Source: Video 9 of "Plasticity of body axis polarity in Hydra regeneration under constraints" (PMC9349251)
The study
The authors cut tissue rings from the body of two Hydra, thread them on a wire so that they fuse into a doublet in a chosen orientation, and film how the doublet regenerates, to learn what sets the polarity of the new body axis.

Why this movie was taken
It follows actin organisation in a head-to-head doublet, in which the originally head-facing sides of the two rings are joined, so both outer ends were originally foot-facing. The Hydra vulgaris (AEP) express lifeact-GFP, which labels actin filaments in the ectoderm, including the long supra-cellular fibres. Only one of the two rings carries a fluorescent tissue dye (Texas Red dextran). Spinning-disk confocal, projected; only the side facing the objective is seen, and the sample can move or rotate. Left: lifeact-GFP in grey. Right: overlay, lifeact-GFP green, tissue dye blue. Clock in h:min after excision, 06:00 to 50:00; 155 frames, about 17 min apart if evenly spaced. Scale bar length not known.

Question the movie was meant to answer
How are the ectodermal actin fibres arranged across the two joined rings over time, and how does this relate to where body structures form, if any do?

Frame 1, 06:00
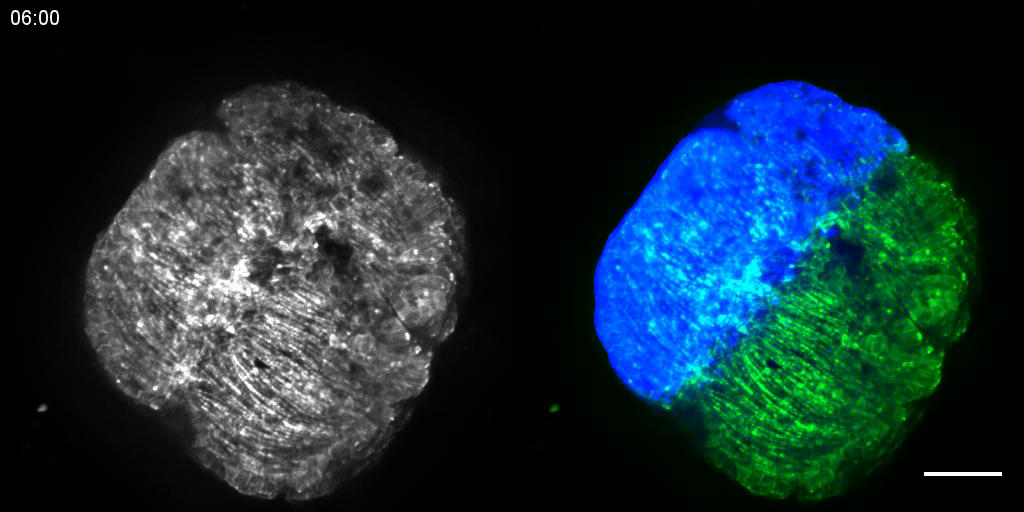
Two rings of Hydra body wall have adhered into one doublet and kept part of their inherited actin order, but the cytoskeleton is not yet continuous across the join. In an intact Hydra, the ectodermal epithelial cells carry basal contractile actin bundles that align from cell to cell into supra-cellular fibres parallel to the body axis, while the endodermal fibres run circumferentially [PMC5576072]. Head-organizer activity, involving Wnt signalling, and the tissue's graded memory of its position normally decide which end makes a head. Here the two head-facing sides meet, so the memories conflict: a head at the join would fit both, whereas a single head-to-foot axis would require one ring to reverse. The fibres mark an axis but not which end is head, so alignment alone cannot settle this.

At 6 h the dye border is sharp, so the ring tissues have mixed little. In the undyed ring, long parallel fibres run roughly perpendicular to the seam, along the original axis; the dyed ring shows shorter, patchier fibres at a similar angle. Along the seam, lifeact-GFP is clumped and disordered beside dark gaps, probably incompletely healed ectoderm. A dark notch at one end of the seam could be a gap or something lying over the tissue. Few fibres clearly cross, and no tentacles or foot are visible.

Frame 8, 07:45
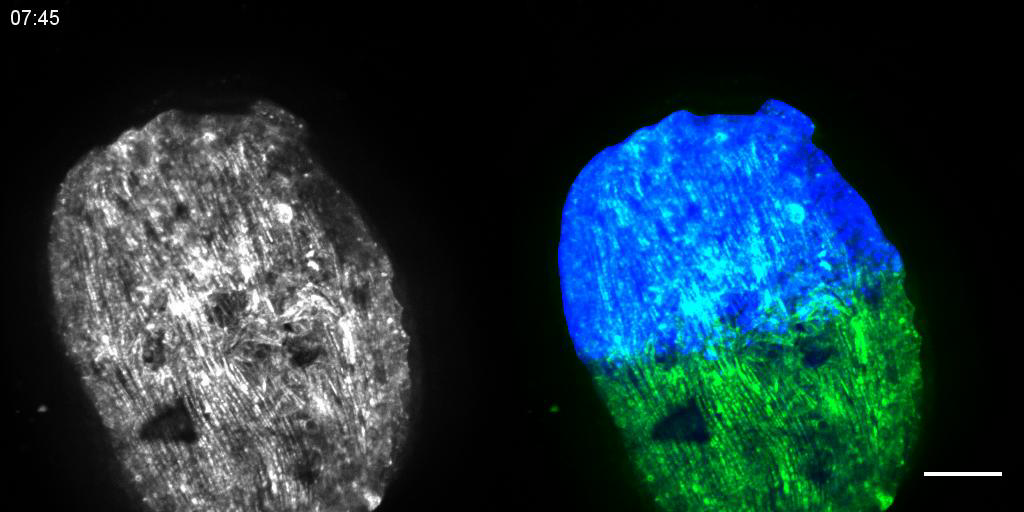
The two rings are becoming mechanically more like one body column: fibres in the dyed ring, patchy at 6 h, now resolve as long parallel arrays along the same axis as those of the undyed ring. On one flank of the seam, bundles from both sides meet nearly end to end, and some appear to cross. Elsewhere along the join the fibres stay tangled and oblique around dark gaps, so continuity is only partial. Epithelial cells probably realign their basal bundles as they form junctions across the wound, though the doublet's turning also brings better-ordered tissue into view.

The doublet lengthens along the fibre axis, mostly after 07:15, and narrows slightly along the seam. That speed suggests muscular shape change, perhaps ectodermal relaxation or endodermal contraction, rather than growth. The dark notch keeps its place from 06:15 while the seam moves past it, so it is an object outside the tissue and not unhealed ectoderm. The dye border stays distinct, and no head or foot structure is visible.

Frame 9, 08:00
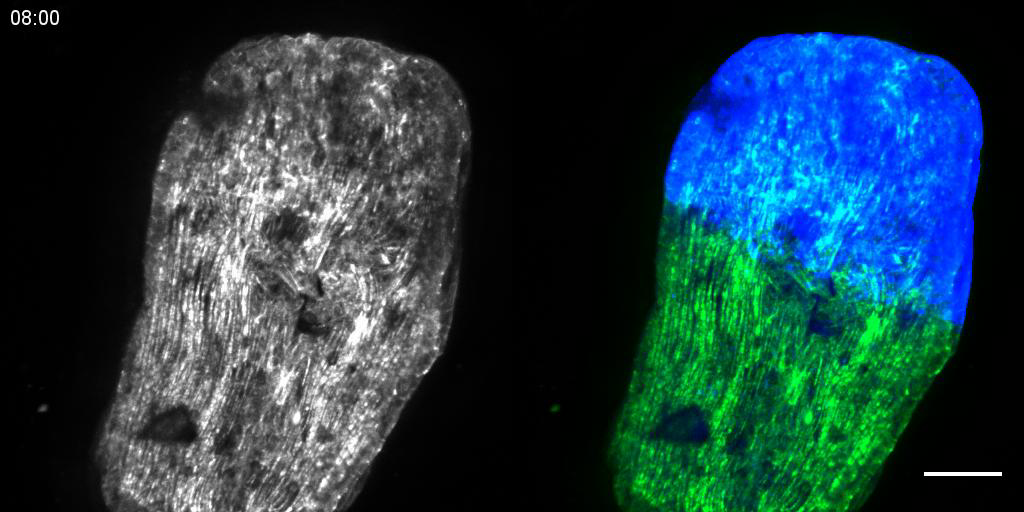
The doublet keeps changing shape as a muscular tube: in about 15 minutes its visible length along the fibres grows by about a fifth and it bends near the seam. This is too fast for growth, and probably reflects relaxing ectodermal fibres, endodermal contraction or both. Most of the gain is in the undyed ring, which narrows slightly; the dyed ring lengthens by only about 7% and the seam keeps its width. The undyed end lies out of view, so part of the gain is tissue shifting into sight. The undyed ring's parallel bundles now look straighter, as expected of a stretched limb, and on one flank fibres run nearly in line across the dye border. Mid-seam, a tangle of oblique fibres and dark gaps persists, so mechanical coupling remains uneven.

The dyed ring's outer, originally foot-facing end changes from a ragged edge with a flap to a smooth dome. The flap may have folded in or been smoothed by stretching, though turning could produce the same view. Fibres there are patchier than near the seam. No head or foot structure is visible.

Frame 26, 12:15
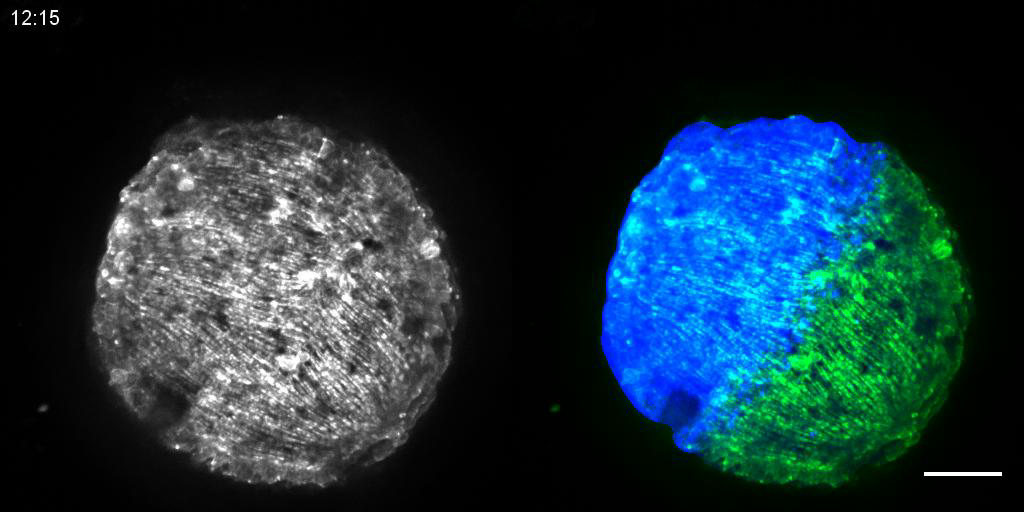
The doublet goes through repeated muscular shortenings before ending as a compact spheroid whose two rings share a largely parallel actin array. It is short at 08:45, long at 10:00, short at 10:15, long again at 10:30 and short from 10:45, so ectodermal contraction along the fibres probably drives the fast changes. From 10:45 to 11:15 the body shortens by about a third compared with 10:30 yet becomes hardly wider along the seam, as a sealed tube of constant volume would. It has therefore tilted, as the larger share of dyed tissue suggests, or lost cavity fluid, as regenerating Hydra do when they rupture [PMC11925399].

The weak point is the seam. A dark cleft lined with rounded dyed cells or fragments widens along the border at 09:45-10:00 and is smaller by 10:30. It is probably an unhealed stretch of ectoderm pulled open as the body lengthens.

Between 10:45 and 12:15 the dye border and fibres turn together, indicating that the whole tissue rotated rather than the cells choosing a new axis. Many fibres now run nearly in line across the border, with only bright clumps and small gaps remaining. Cells have probably joined and aligned bundles across the wound, although a different face may now be visible. The border stays fairly sharp, and no head or foot structure is visible.

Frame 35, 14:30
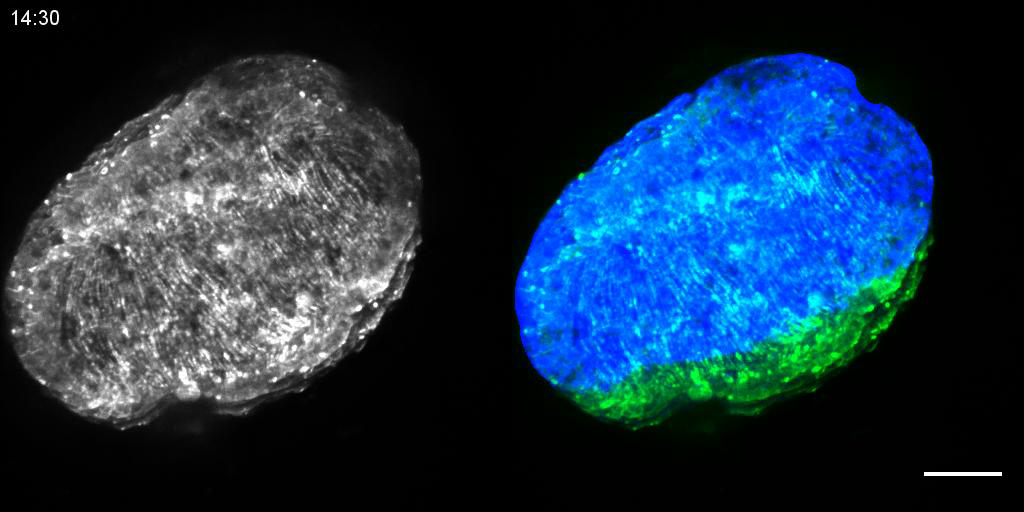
The two rings now pull together as one contractile tube. Up to 13:30 the tissue turns slowly, with border and fibres rotating together. By 13:45 the doublet has lengthened along its fibres, and long bundles run nearly straight across much of the dye border, the clearest sign yet that ectodermal cells have linked their actin across the join.

By 14:00 the doublet is short along that axis and about half again as broad along the seam, probably through strong ectodermal contraction. A dark gap containing rounded dyed cells or fragments appears at the join. It closely resembles the cleft of 09:45-10:30, so the same weak part of the seam has probably turned back into view or been stretched open again. In other regenerating Hydra, contraction of ordered fibres focuses strain, and tears, on disordered sites [PMC11925399], but a deep fold could look similar.

By 14:30 the doublet has rolled so that the dyed ring faces us and the seam lies near the edge, leaving the gap's fate unknown. Fibres in the dyed ring still run mostly toward the border but curve and fan, and beyond a clumped band farther from the seam they become sparse. That region may lie near the closing outer end. No head or foot structure is visible.

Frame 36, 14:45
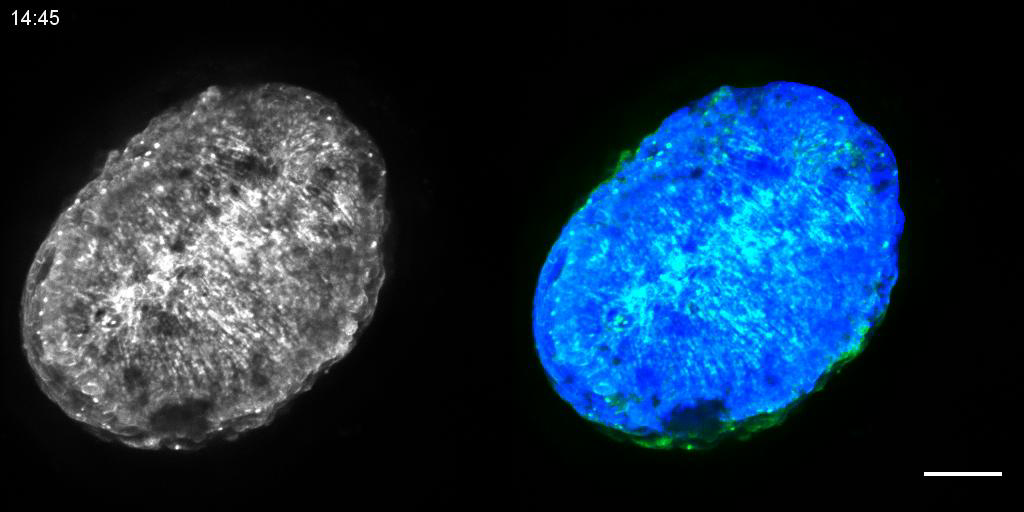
The doublet has rolled further in 15 minutes, so we now look almost straight at the dyed ring's outer, originally foot-facing end. Undyed tissue is reduced to a thin rim on the seam side, and a trace of it appears along the opposite edge, as expected if the other ring lies behind.

The clumped band now crosses the middle of this face, with short fibres approaching it from the seam side and splaying around parts of it. I therefore correct the last note: the band itself, rather than the sparse area beyond it, is probably where the open end has drawn shut. Ectodermal edges meeting along a line would leave such disordered, lifeact-rich tissue, although a contraction fold could look similar. Small dark pits near one end of the band may be incompletely sealed spots.

The stronger lifeact signal may reflect bunched actin, or simply this region turning toward the objective. The dark patch at the seam-side margin lies near the previous notch and could be the fixed obstruction, so it does not show whether the seam tore. No foot or head structure is visible.

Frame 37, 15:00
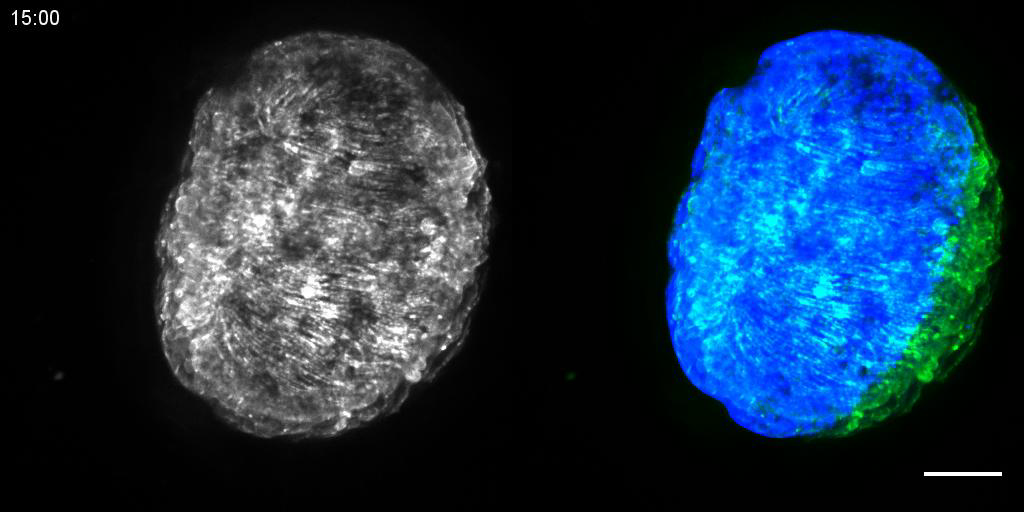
The doublet has turned as a whole again, giving a better view of how the dyed ring's actin meets its outer end. The dye border, the fibres and the clumped band swing together, so the cells have not chosen a new axis. The outer end tips away, exposing a wider strip of the undyed ring beside the border, while the trace of undyed tissue along the opposite edge disappears.

Between the border and the band, ectodermal fibres form long, roughly parallel arrays along the inherited axis. Near the band's two extremities they curve and fan, which supports my reading of it as a drawn-shut opening: axial fibres must converge where a tube closes along a line. A contraction fold remains possible. In other regenerating Hydra, such sites of fibre convergence often coincide with a later head or foot, but neither is visible here.

The exposed border shows no large gap, although a tear could lie out of view. Continuity across it cannot be judged at this steep edge.

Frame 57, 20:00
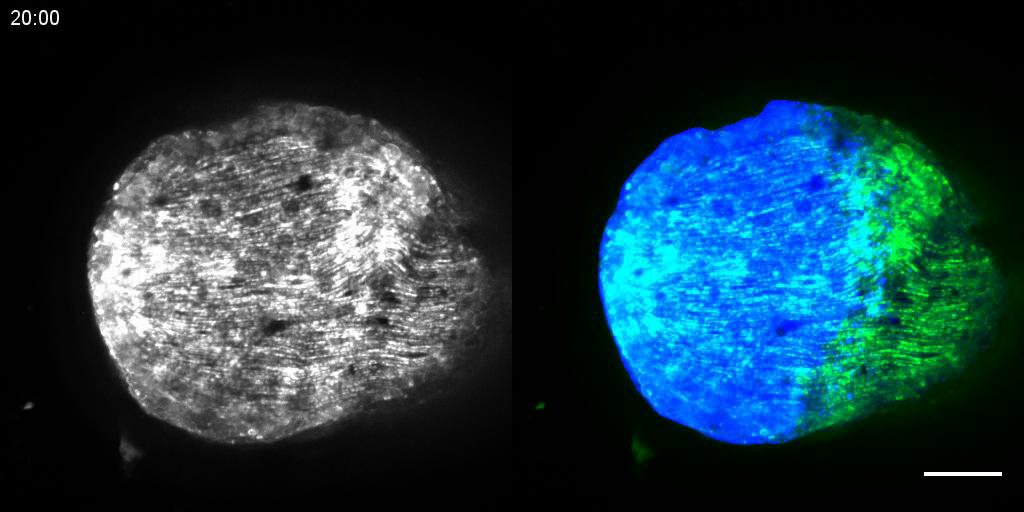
The two rings now share long ectodermal actin fibres along the inherited axis, while disorder is concentrated at one part of the join. The doublet is seen end-on again from 15:30 to 16:00, then rolls slowly back and exposes more of the undyed ring. The tissue also contracts along its fibres and broadens along the seam at 18:30 and, most strongly, at 19:30, recovering within 15 minutes each time. These reversals show linked bundles pulling as one muscle; the gain in visible length by 20:00 is part recovery, part turn.

By 20:00 many bundles run almost in line across the dye border on one flank, strengthening the case for linked actin. Elsewhere along the border, a lifeact-rich patch, already visible from about 16:30-17:30 and mainly in the undyed ring, holds short oblique fibres, and neighbouring undyed-ring fibres bend around it. Because it outlasts both contractions, it is unlikely to be only a brief local contraction; it could be poorly matched healing or an early organising site.

At the dyed outer end, the clumped band has become a compact patch toward which fibres converge, consistent with a closed opening, though foreshortening contributes. The dark diamond at 15:45 matches a fixed object later seen outside the tissue, so it was not a wound. No head or foot structure is visible.

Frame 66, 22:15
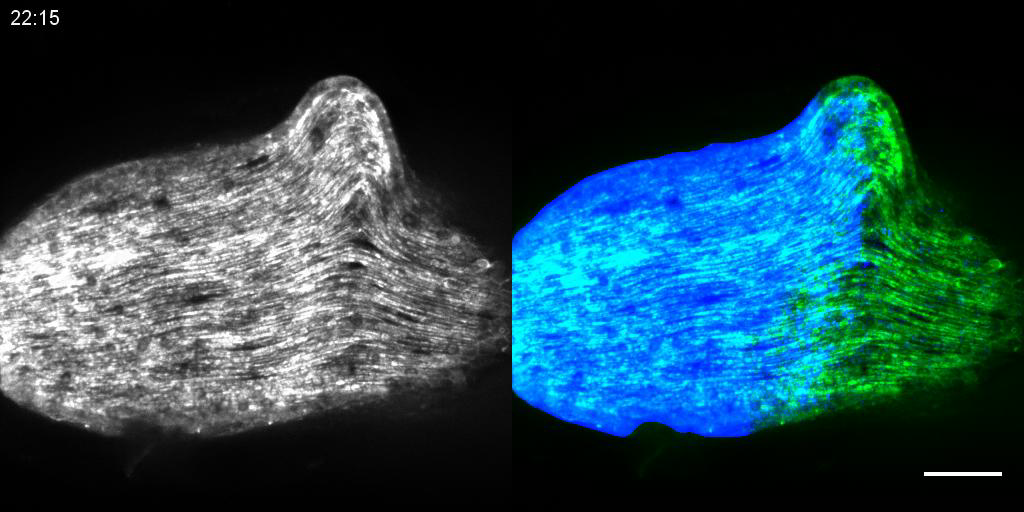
The doublet is now raising a protrusion at the join, built from both rings, at the lifeact-rich patch I flagged at 20:00. After briefly rounding at 20:30, the tube re-extends by 20:45 and the patch stands out as a blunt corner. It becomes a broad bulge by 22:00 and a narrower dome by 22:15, with the dye border running through it.

Ectodermal fibres from both rings turn into the dome. Just below its base they meet in an inverted V around a small gap, while farther along the seam they still run across the border. This favours an organising site over simple mismatched healing: in other Hydra, such three-way fibre junctions flank the base of a side axis whose tip gathers fibres. A head here would fit both rings' memories, but no tentacles or mouth are visible.

The dome's fast sharpening probably reflects muscular shape change and turning into profile more than growth, though it persists as the body lengthens beyond the field.

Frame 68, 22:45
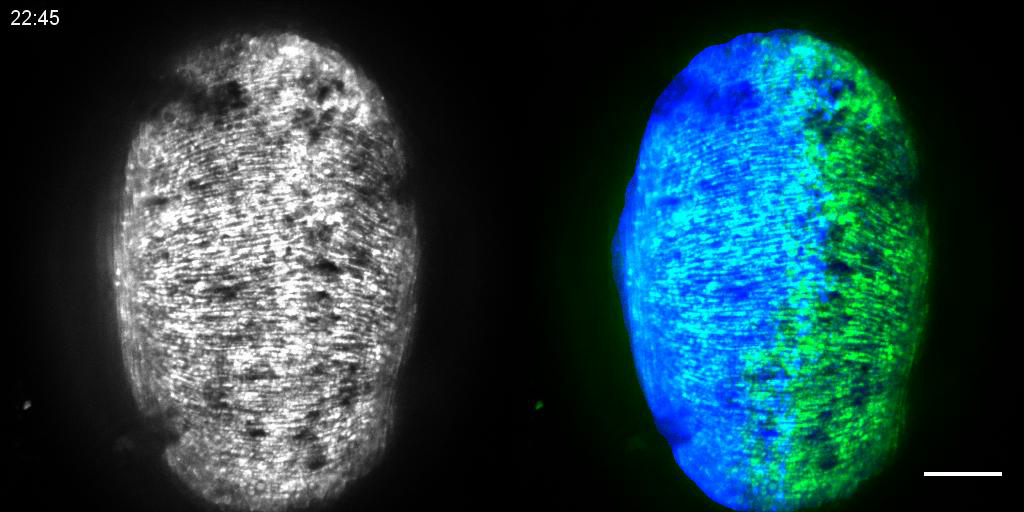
The doublet contracts strongly as one muscular tube, and the dome at the join loses its separate outline. At 22:30 the body is still long, with the dome already broader and the inverted V of fibres still at its base. By 22:45 the tissue is much shorter along its fibres and wider along the seam. This is the geometry expected if linked ectodermal bundles shorten around a fluid-filled cavity, pushing the wall outward, although some turning may contribute.

Many fibres still run nearly in line across the dye border, now looking shorter and more beaded, probably because contraction buckles the cell layer. The fibre pattern therefore survives the shape change. A patchy, lifeact-rich region with dark gaps remains near the end of the seam where the dome stood, but the V can no longer be resolved. The dome was probably pulled into the rounded wall rather than lost, so its prominence depends partly on muscle state. No tentacles or mouth are visible.

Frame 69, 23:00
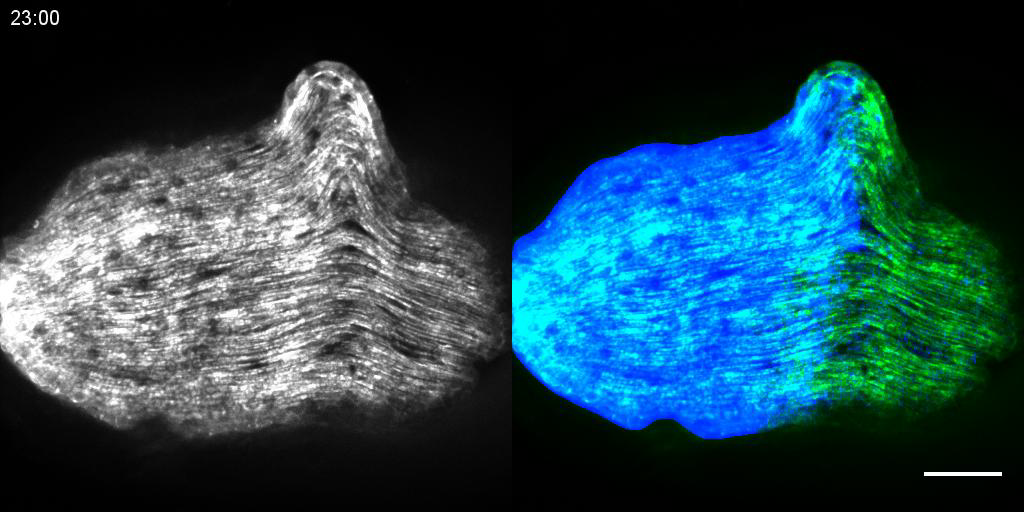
The doublet relaxes from its contraction, and the dome at the join stands out again, now taller and narrower than at 22:15. In 15 minutes the body becomes at least half again as long along its fibres and much narrower along the seam. Relaxing ectodermal bundles, perhaps with endodermal contraction, can do this; growth cannot. The dome's return supports the idea that contraction had only flattened it into the wall, though turning into profile may add to its height.

The dye border still runs through the dome, so both rings contribute tissue. Fibres from each ring turn up its flanks toward the tip, and the inverted V is visible again at its base. Farther along the seam, long bundles cross between the rings in stacked arches that point toward the dome, good evidence that the actin is linked there. The arches may reflect tissue drawn toward the outgrowth, or simply bending of the tube. The arrangement resembles a side axis forming at the joined head-facing sides, but no tentacles or mouth confirm a head.

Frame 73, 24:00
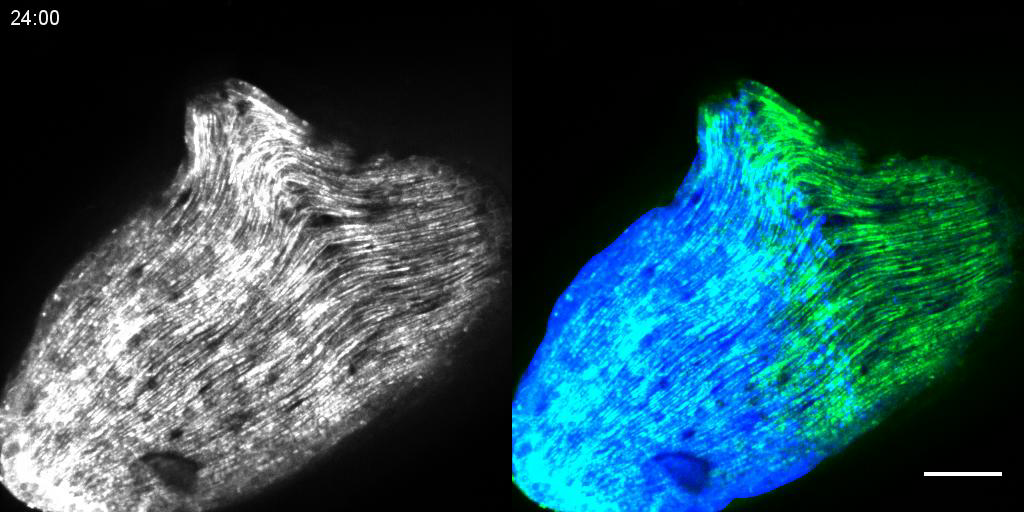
The outgrowth at the join is becoming a lasting part of the body: it now survives a contraction that shortens the rest of the tube. At 23:15 the doublet is short and broad along the seam, yet the dome persists as a wide-based cone, unlike at 22:45 when it merged into the wall. The 23:30 lifeact image is a repeat of 23:15, so it adds no evidence. At 23:45 the body is still short and the dome lower but distinct, an independent view of the same persistence. The body then lengthens again by 24:00 and swings obliquely, too fast for growth.

At 24:00 ectodermal fibres from both rings sweep up into the outgrowth, while those below cross the border in bent but continuous arrays. Between these streams lies a small gap, the clearest view yet of the three-way junction at the base. Its survival through repeated contractions suggests that cell junctions hold the pattern in place. In budding Hydra, a triangular area likewise separates parental fibres from those realigned along the new axis [PMC5576072], so this is probably an early head axis. The tip looks blunt and less ordered, perhaps from tilt or local contraction, with no tentacles or mouth.

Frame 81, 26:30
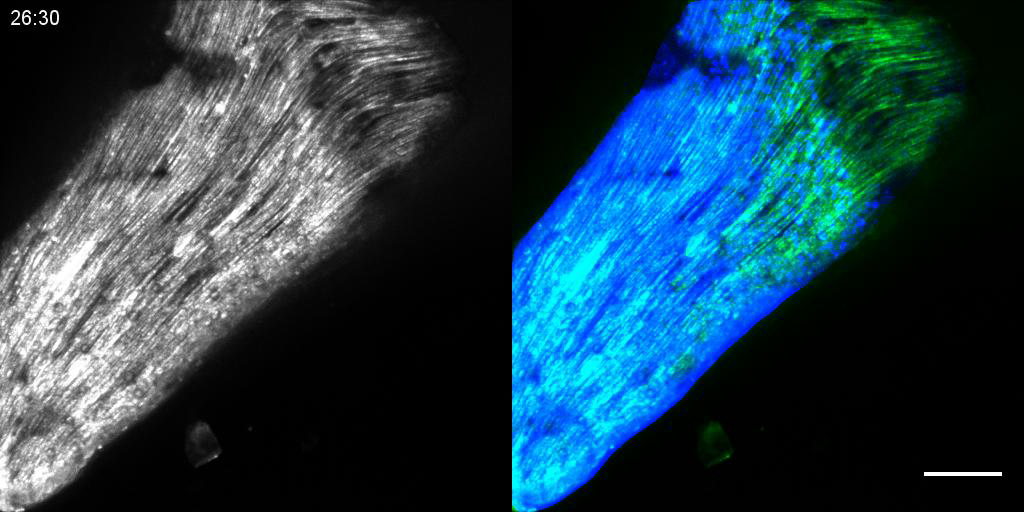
The outgrowth now behaves as a side axis joined to both rings, rather than a bump raised by contraction. By 24:15 it is a narrow, round-tipped column, and it keeps its place at the join while the body contracts at 25:00, partly re-extends by 25:15 and shortens again by 25:45. After an unrecorded gap of 45 minutes the dyed limb is long and narrow at 26:30. These reversals point to muscle activity, although some net growth of the outgrowth remains possible.

At 26:30 the dyed ring's ectodermal fibres run almost straight into the outgrowth, while those of the undyed ring bend around toward it, leaving a dark, sparse region between the streams. The Y-shaped order thus persists as the limbs realign. Dyed spots dot the undyed side of the border, suggesting modest local mixing or overlapping layers. At 25:45 the undyed limb's edge comes briefly into view, scalloped and split by a cleft; this may be a puckered or unsealed outer end, or only a contraction fold.

The dark notch across the outgrowth stays nearly still while tissue moves past, so it is probably another external obstruction, not a constriction. The tip has been out of view since 25:00, so a head cannot be judged.

